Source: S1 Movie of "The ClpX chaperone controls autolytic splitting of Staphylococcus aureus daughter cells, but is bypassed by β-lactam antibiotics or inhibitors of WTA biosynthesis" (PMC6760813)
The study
The authors compare wild-type S. aureus with mutants lacking ClpX, a conserved ATP-dependent chaperone, and examine growth, cell division and the cell wall, with and without low doses of β-lactam antibiotics such as oxacillin.

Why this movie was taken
To follow single cells and their descendants over time. Automated phase contrast, 100x objective, no fluorescent marker; strain SA564, on semisolid TSB pads at 30°C. Cells were first grown at 37°C for four generations, then at 30°C for 90 min before imaging. Left column wild type, right column clpX deletion mutant. Top row: no oxacillin. Middle row: oxacillin (0.01 µg/ml, below the lethal dose) from 90 min before imaging (T=-90). Bottom row, clpX only: oxacillin from the start of imaging (T=0); bottom left is empty. Each panel follows one micro-colony. One image every 6 min; printed clock 0 to 360 min. Scale bar 5 µm.

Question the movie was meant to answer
How do individual wild-type and clpX cells grow, divide and survive at 30°C, and does oxacillin, or the time it is added, make any difference?

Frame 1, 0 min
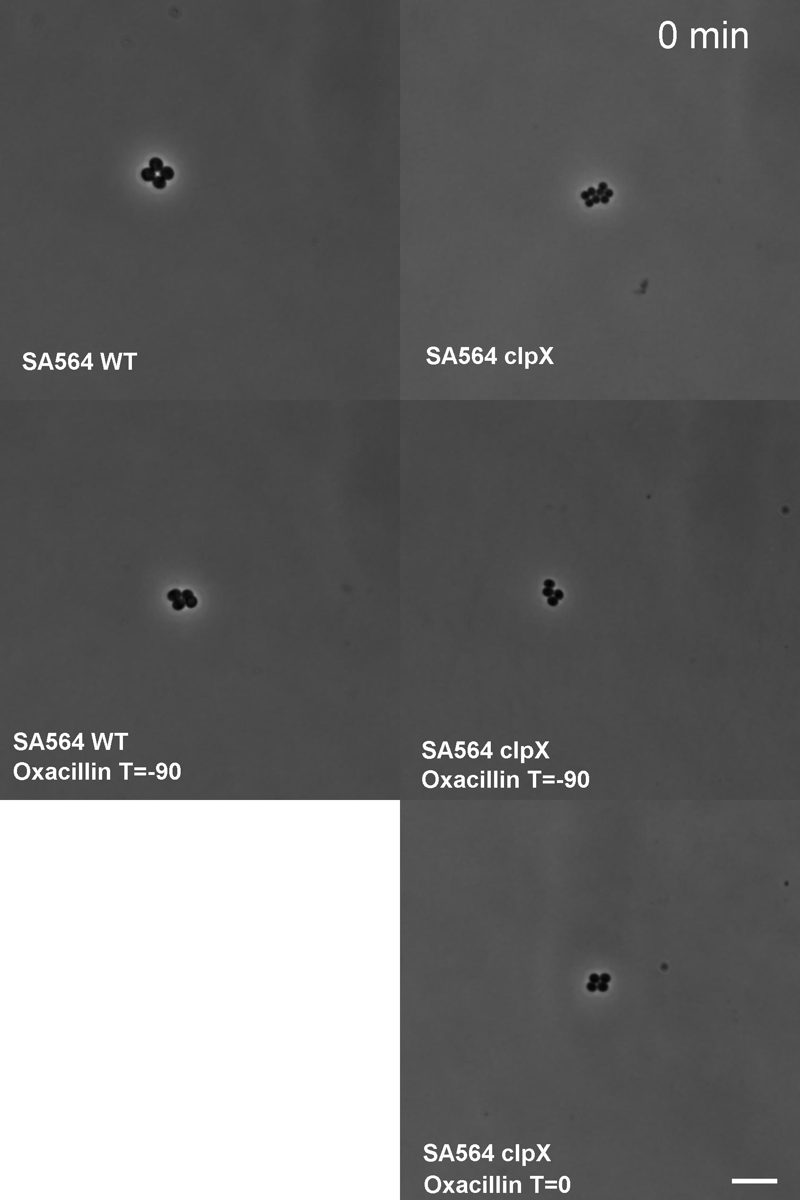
Staphylococcus aureus is a near-spherical coccus held against its turgor by a thick peptidoglycan wall. To divide, it builds a septum across its middle, then splits the outer wall at the septum's edge so that two daughters pop apart, and successive division planes tend to be perpendicular. Penicillin-binding proteins cross-link the new wall, and oxacillin blocks their transpeptidase activity. Autolysins cut wall for separation, so synthesis and cutting must stay balanced. ClpX unfolds proteins, either feeding them to the ClpP protease or acting alone as a chaperone. The experiment asks whether losing it upsets that balance at 30°C, and whether a sublethal β-lactam worsens or relieves the defect.

At time zero every lineage starts as a small cluster of about four to eight cocci, still stuck together after recent divisions; the untreated wild type and the clpX cells due for oxacillin from now form near-square tetrads, as alternating division planes would produce. All the cells are phase-dark, meaning their dense cytoplasm is retained, so none has visibly lysed, even after 90 min in oxacillin. The clpX cocci look smaller than wild type, most clearly without drug, perhaps because they divide or separate at a smaller size, though one cluster per condition cannot establish that. Phase contrast does not resolve septa here, and a dark cell is not necessarily able to grow.

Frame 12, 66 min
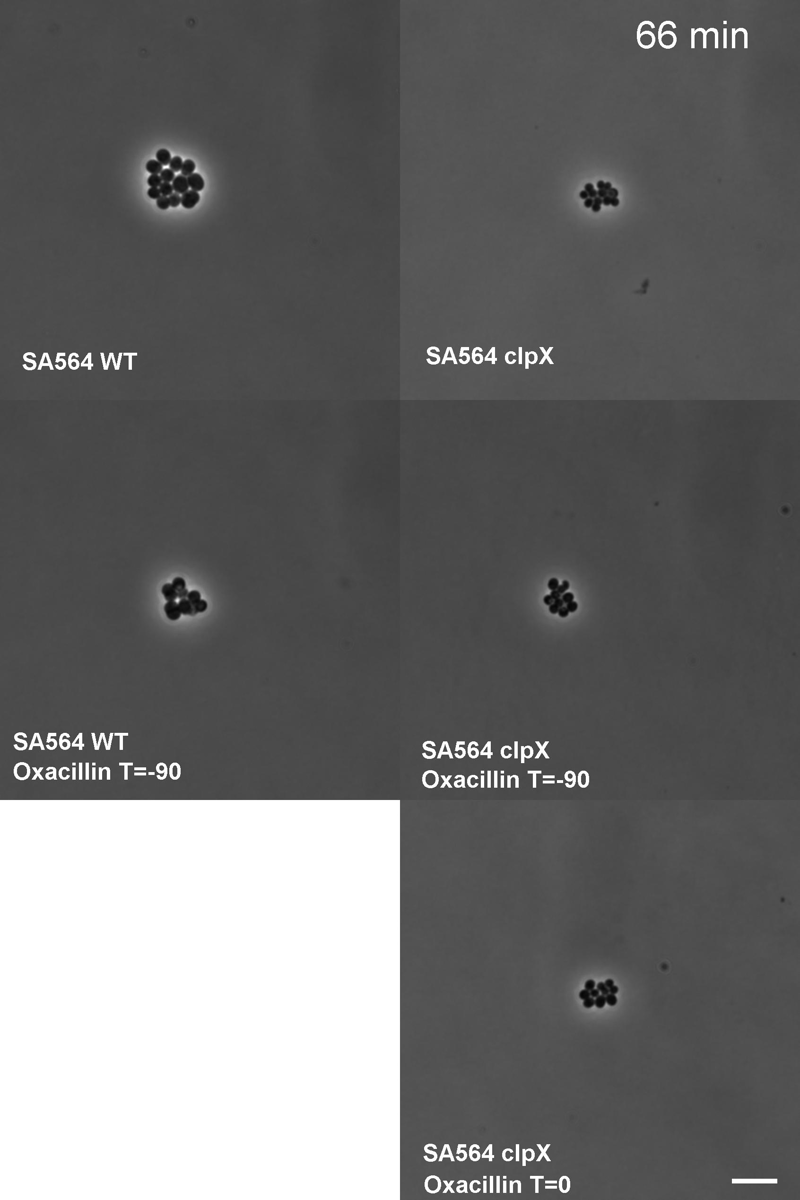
The untreated wild type is running ordinary growth and division cycles, while the clpX mutant without drug starts one round of division and then pauses. The wild-type tetrad holds at four until 18 min while its cells enlarge, splits to seven or eight by about 36-42 min, then reaches about 14 by 66 min: nearly two doublings, in two partly synchronous rounds expected of sisters. Untreated clpX goes from eight small cocci to about twelve, with daughters appearing between 36 and 54 min and almost no area gained after that. One of its cells acquires a pale centre inside a dark rim, either two daughters standing on end or early loss of cytoplasm.

Oxacillin slows the wild type without stopping it: four cells become seven by 18 min, then mostly swell, and the cluster's area grows about 2.5-fold against nearly 4-fold undrugged. One small cell between its neighbours turns grey from 36 min, perhaps from lost cytoplasm or from slipping out of plane. Both drugged clpX tetrads reach eight cells and then about ten, with area up about 2.3-fold, against 1.6-fold for undrugged clpX. The drug is therefore not adding to the mutant's defect so far, and may ease it. In other S. aureus work, ClpXP degrades the splitting enzyme Sle1, and oxacillin delays daughter splitting (PMC7187620), so the drug could be restraining separation that comes too early. Since the undrugged mutant also began a division round, a first doubling alone does not prove rescue.

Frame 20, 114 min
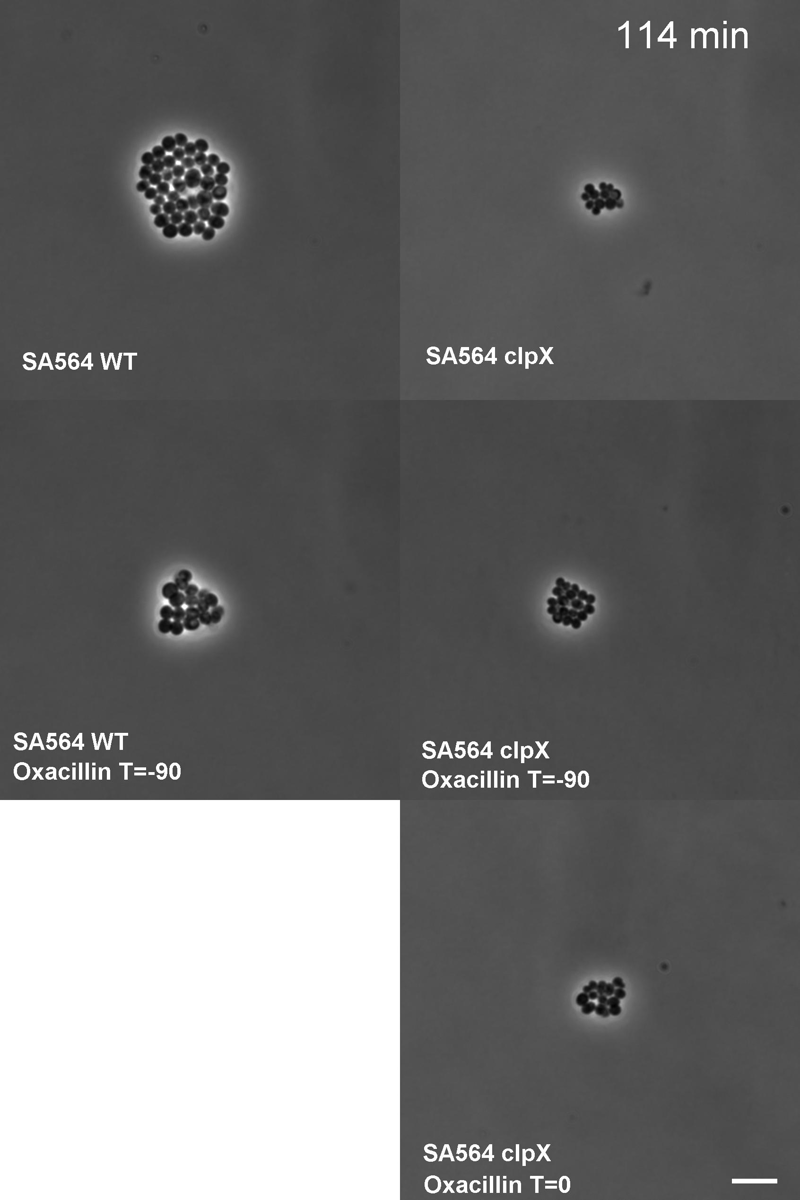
Untreated wild-type cells keep coupling growth to daughter separation, rising from about 14 to just over 40 cells, a doubling roughly every 30 min. New daughters now appear in nearly every frame, so the early synchrony is fading. The untreated clpX cluster is almost stalled, gaining only about a tenth in area, and it loses a cell: a coccus at its edge that had been enlarging is fully dark at 102 min, abruptly pale at 108 min, and a faint outline at 114 min. Loss of that much density within one frame, at an uncrowded edge and with its neighbours still in focus, is best read as lysis. Several surviving cells grow larger without splitting, so the failure lies in division and integrity as well as in growth.

Oxacillin separates the genotypes. Treated wild type about doubles, in roughly 45 min; its cells are swollen and several show pale centres at 78-102 min, but by 108 min some of these resolve into overlapping daughters, so stacking probably explains much of the mottling. The pretreated clpX cluster nearly doubles to 18 or so compact cocci, strengthening the idea that the drug eases the defect. With oxacillin only from time zero, clpX cells add several daughters and about 1.6-fold in area, some enlarging while others stay small. That is slower than the pretreated mutant but far ahead of the undrugged one, although one lineage per condition cannot settle the effect of timing.

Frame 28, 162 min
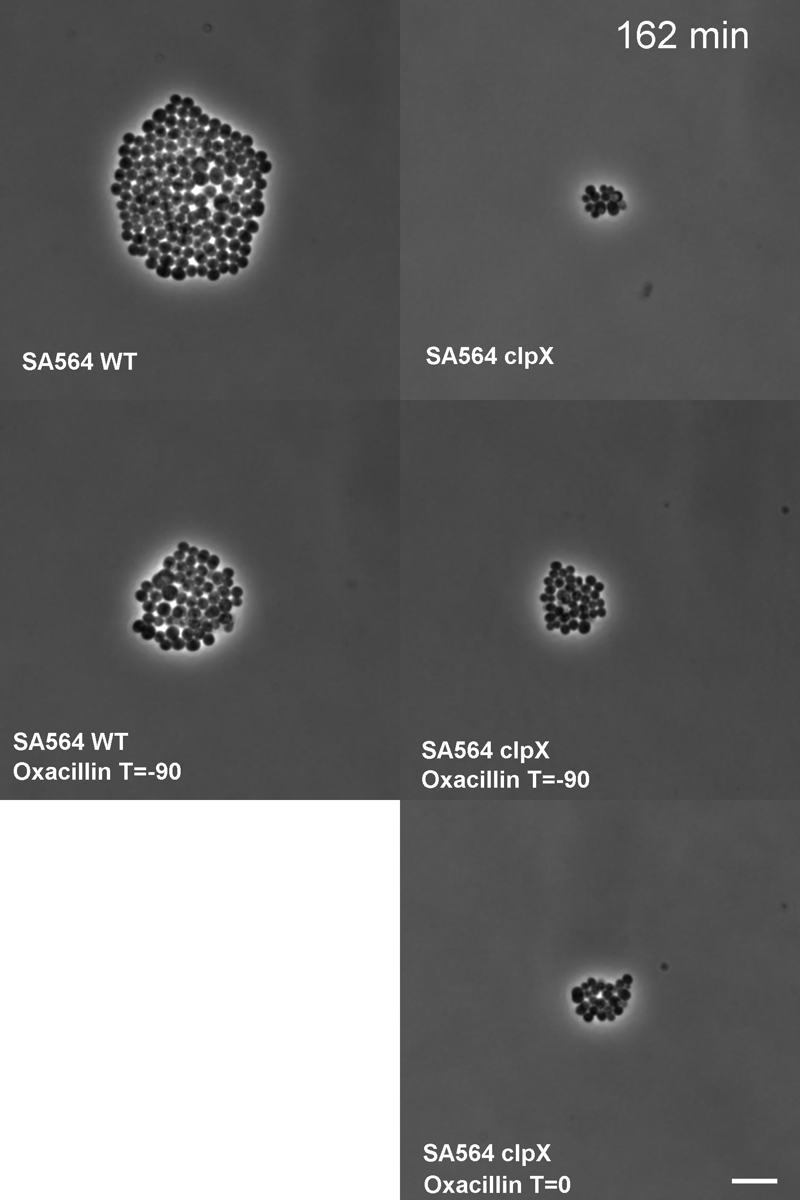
Wild-type cells keep dividing exponentially: the untreated colony rises from just over 40 to roughly 140 cells, still doubling about every 30 min in a nearly single-layered sheet. The oxacillin-treated wild type now recovers pace, roughly tripling to 55-60 cells, a doubling in about 29 min. Two cells near one flank become conspicuously swollen, but most are round and phase-dark and the earlier mottled cells resolve into daughters, so most of that mottling was stacking. At this dose, remaining penicillin-binding protein activity presumably supports division, though not evenly in every cell.

Pretreated clpX cells add about another doubling, reaching some 33-35 mostly dark cocci; one coccus at the margin grows clearly larger than its neighbours without splitting, so early drug does not normalise every cell. Untreated clpX cells gain almost no number and only about a tenth in area. The lysed cell remains as a pale outline at the edge, and its dark neighbour swells into an oblong, undivided cell. The clpX cells drugged from time zero grow about 1.4-fold, adding several daughters while a large cell at their edge elongates. Drug timing therefore still appears to matter, perhaps because oxacillin prevents a septal defect better than it repairs one.

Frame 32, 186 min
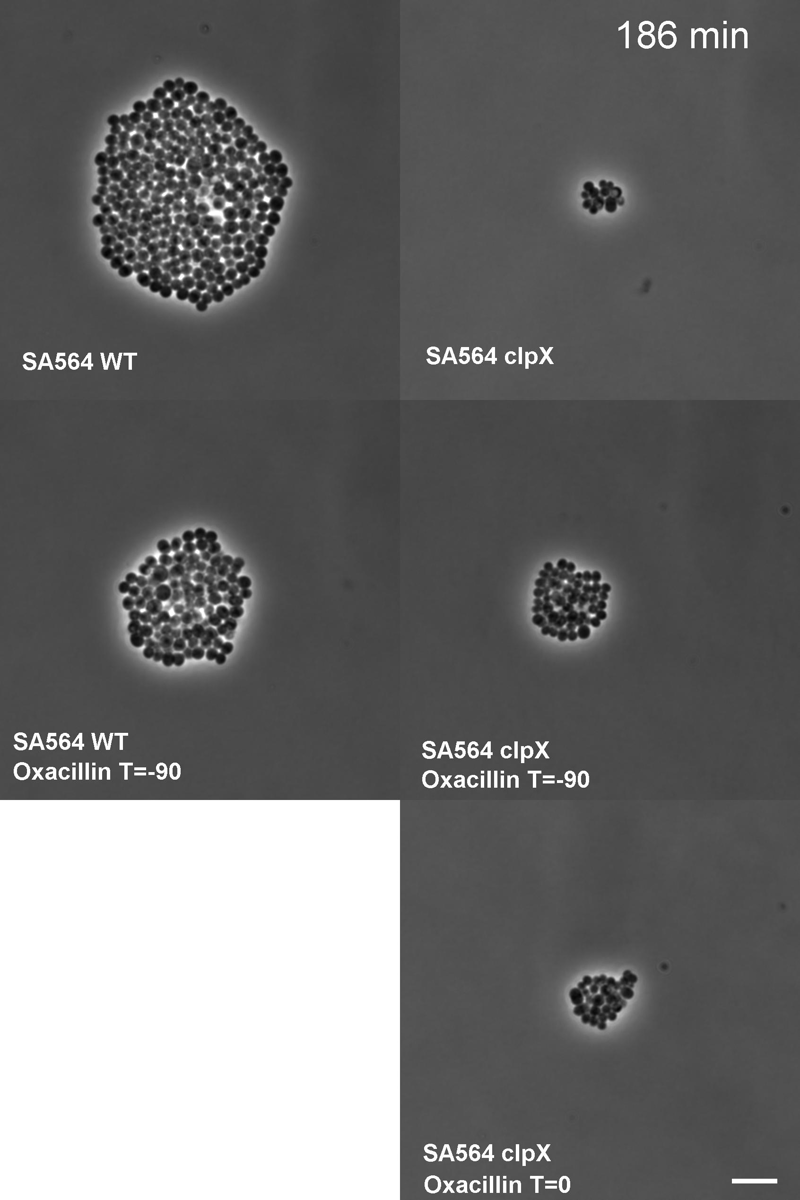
Wild-type cells are still turning growth directly into separated daughters. The untreated colony covers about 1.5 times its previous area and holds more than 200 cells, while the oxacillin-treated one grows about 1.6-fold, so this dose now costs the wild type little speed. Its two swollen cells persist inside the colony as neighbours divide around them. In the untreated colony, a small interior patch becomes pale and loosely packed after 168 min. One or two cells there may have lost contents, but crowding could equally have pushed them out of focus.

Pretreated clpX cells keep adding daughters, reaching roughly 45, but at a slower pace than either wild-type colony, so early oxacillin sustains their division without restoring the normal rate. The clpX cells drugged from time zero also gain several daughters, which fill the gap in their cluster and raise its area about 1.2-fold, although one or two enlarged cells show no clear division. Late drug therefore permits proliferation in some cells, perhaps those with intact septa at exposure. Untreated clpX cells remain almost arrested: the cell that lysed earlier is still a pale outline, and the swollen cell beside it lengthens further without splitting.

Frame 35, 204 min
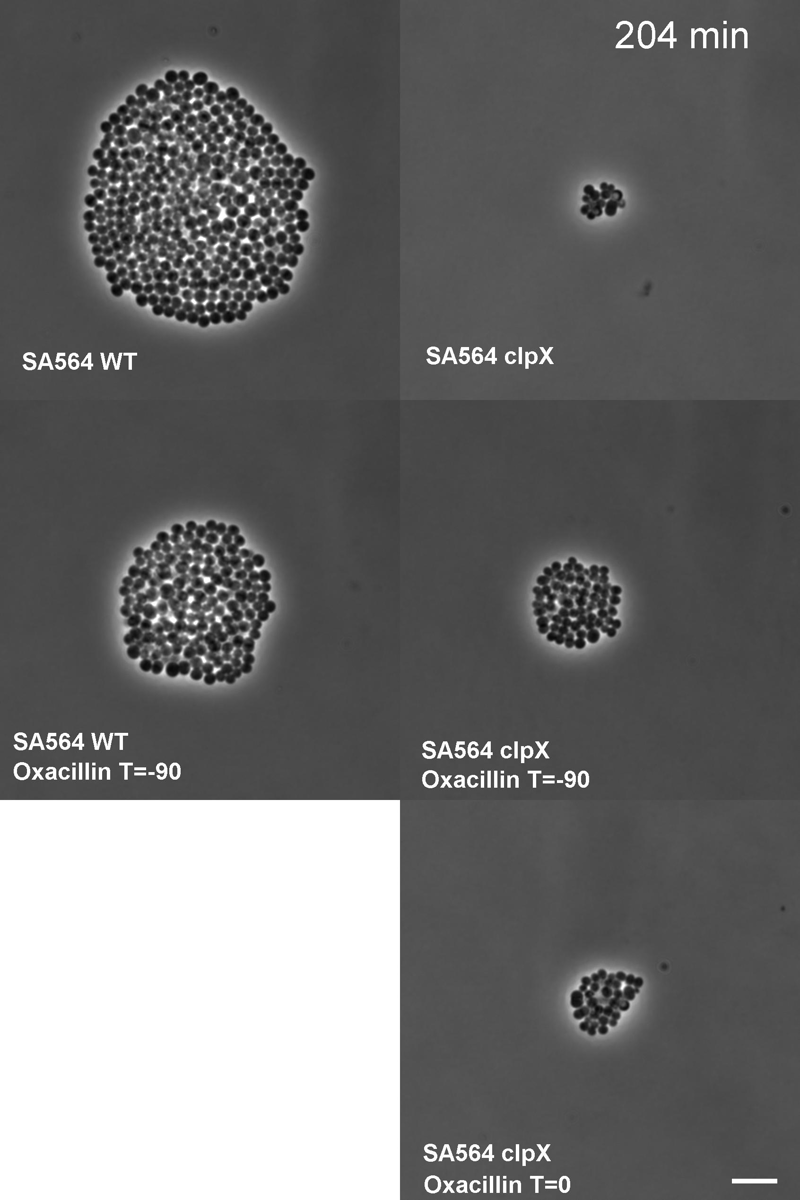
Oxacillin-treated wild-type cells now spread faster than untreated ones. Their colony area grows about 1.5-fold against roughly 1.35-fold, so residual cross-linking still supports division at this dose. Their crowded interior resolves into separate round cocci by 198 min, but the swollen cells remain recognisable among them, as cells that grow without completing separation would. Slower spreading of the untreated colony need not mean slower growth: its interior cells look greyer and may be pushing out of the focal plane.

The pale interior patch in the untreated wild type closes by 198 min as cells fill it, which favours rearrangement over the lysis I considered earlier.

Pretreated clpX cells expand about 1.3-fold to perhaps 60 cocci, so early-drug growth is sustained. With oxacillin from time zero, clpX cells gain about 1.25-fold, nearly as much in relative terms, and loosen around a small gap. The enlarged cell at that cluster's edge now carries a faint band across its middle, consistent with a division begun but not split. Untreated clpX cells add little beyond a slight shift of overlapping cells along one flank, and the lysed cell's outline persists at the edge.

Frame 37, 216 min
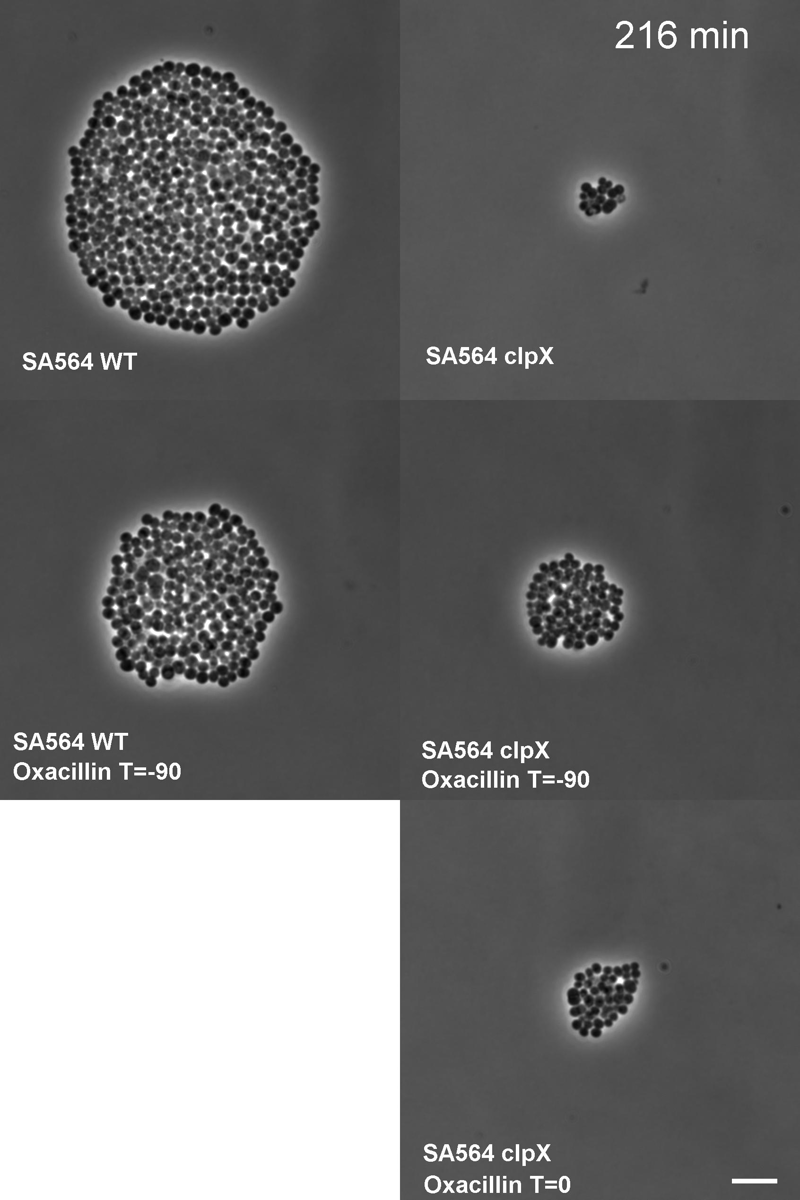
Wild-type cells still turn growth into separated daughters, and crowding now shapes the colony. Untreated cells spread about 1.2-fold, to nearly 400 cocci, and by 216 min they have filled in around the group that jutted from one flank at 204 and 210 min, as cells pushing on neighbours would do. This is below the 1.3-fold expected from a 30 min doubling. Cell cycles may be lengthening, but greyer interior cells could also be lifting off the pad, which would hide growth from an area measure. Oxacillin-treated wild type spreads nearly 1.3-fold, so the drug's early cost remains mostly recovered.

Pretreated clpX cells gain a little over 1.1-fold, to perhaps 70 mostly dark cocci. With oxacillin from time zero, clpX cells spread faster in relative terms, about 1.2-fold; daughters close the gap in the middle of the cluster while another opens near one corner, so proliferation is uneven but real. In the untreated clpX cluster, the cell with a pale centre and dark rim is replaced at 210 min by two intact, dark cocci side by side. It was therefore a pair standing on end that toppled, not a dying cell. The oblong swollen cell turns with this shift and stays undivided, and the lysed cell beside it remains a pale outline. Area hardly changes, so net growth is still nearly absent.

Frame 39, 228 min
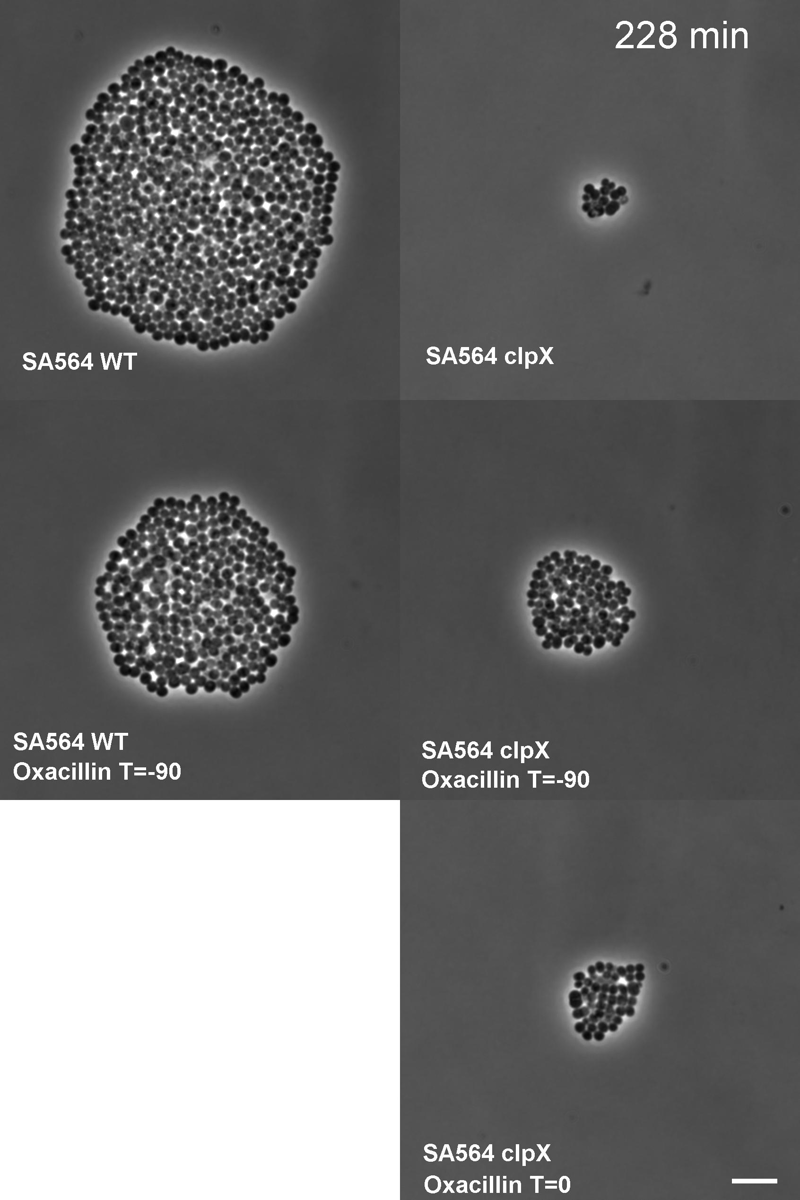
Oxacillin-treated wild-type cells now grow about as fast as this assay can show. Their colony spreads nearly 1.3-fold in 12 min, equivalent to a doubling in 35 min or less, against 1.2-fold for the untreated colony, whose crowded centre may hide growth. Inside the treated colony, however, the persistent swollen cells now form an elongated, two-lobed body that turns paler than its neighbours by 228 min. Weakly cross-linked wall that swells and then leaks would explain this, though a large body lifted out of focus could also look pale. The dividing cells around it stay intact, and they fill the colony's indented lower margin.

Pretreated clpX cells spread about 1.2-fold, still mostly as small cocci. With oxacillin from time zero, clpX cells spread about 1.1-fold through several divisions, while the enlarged dark cell at the cluster's edge persists with its band across the middle, consistent with a few stalled cells beside slowly dividing ones. Untreated clpX cells show almost no growth and no new lysis.

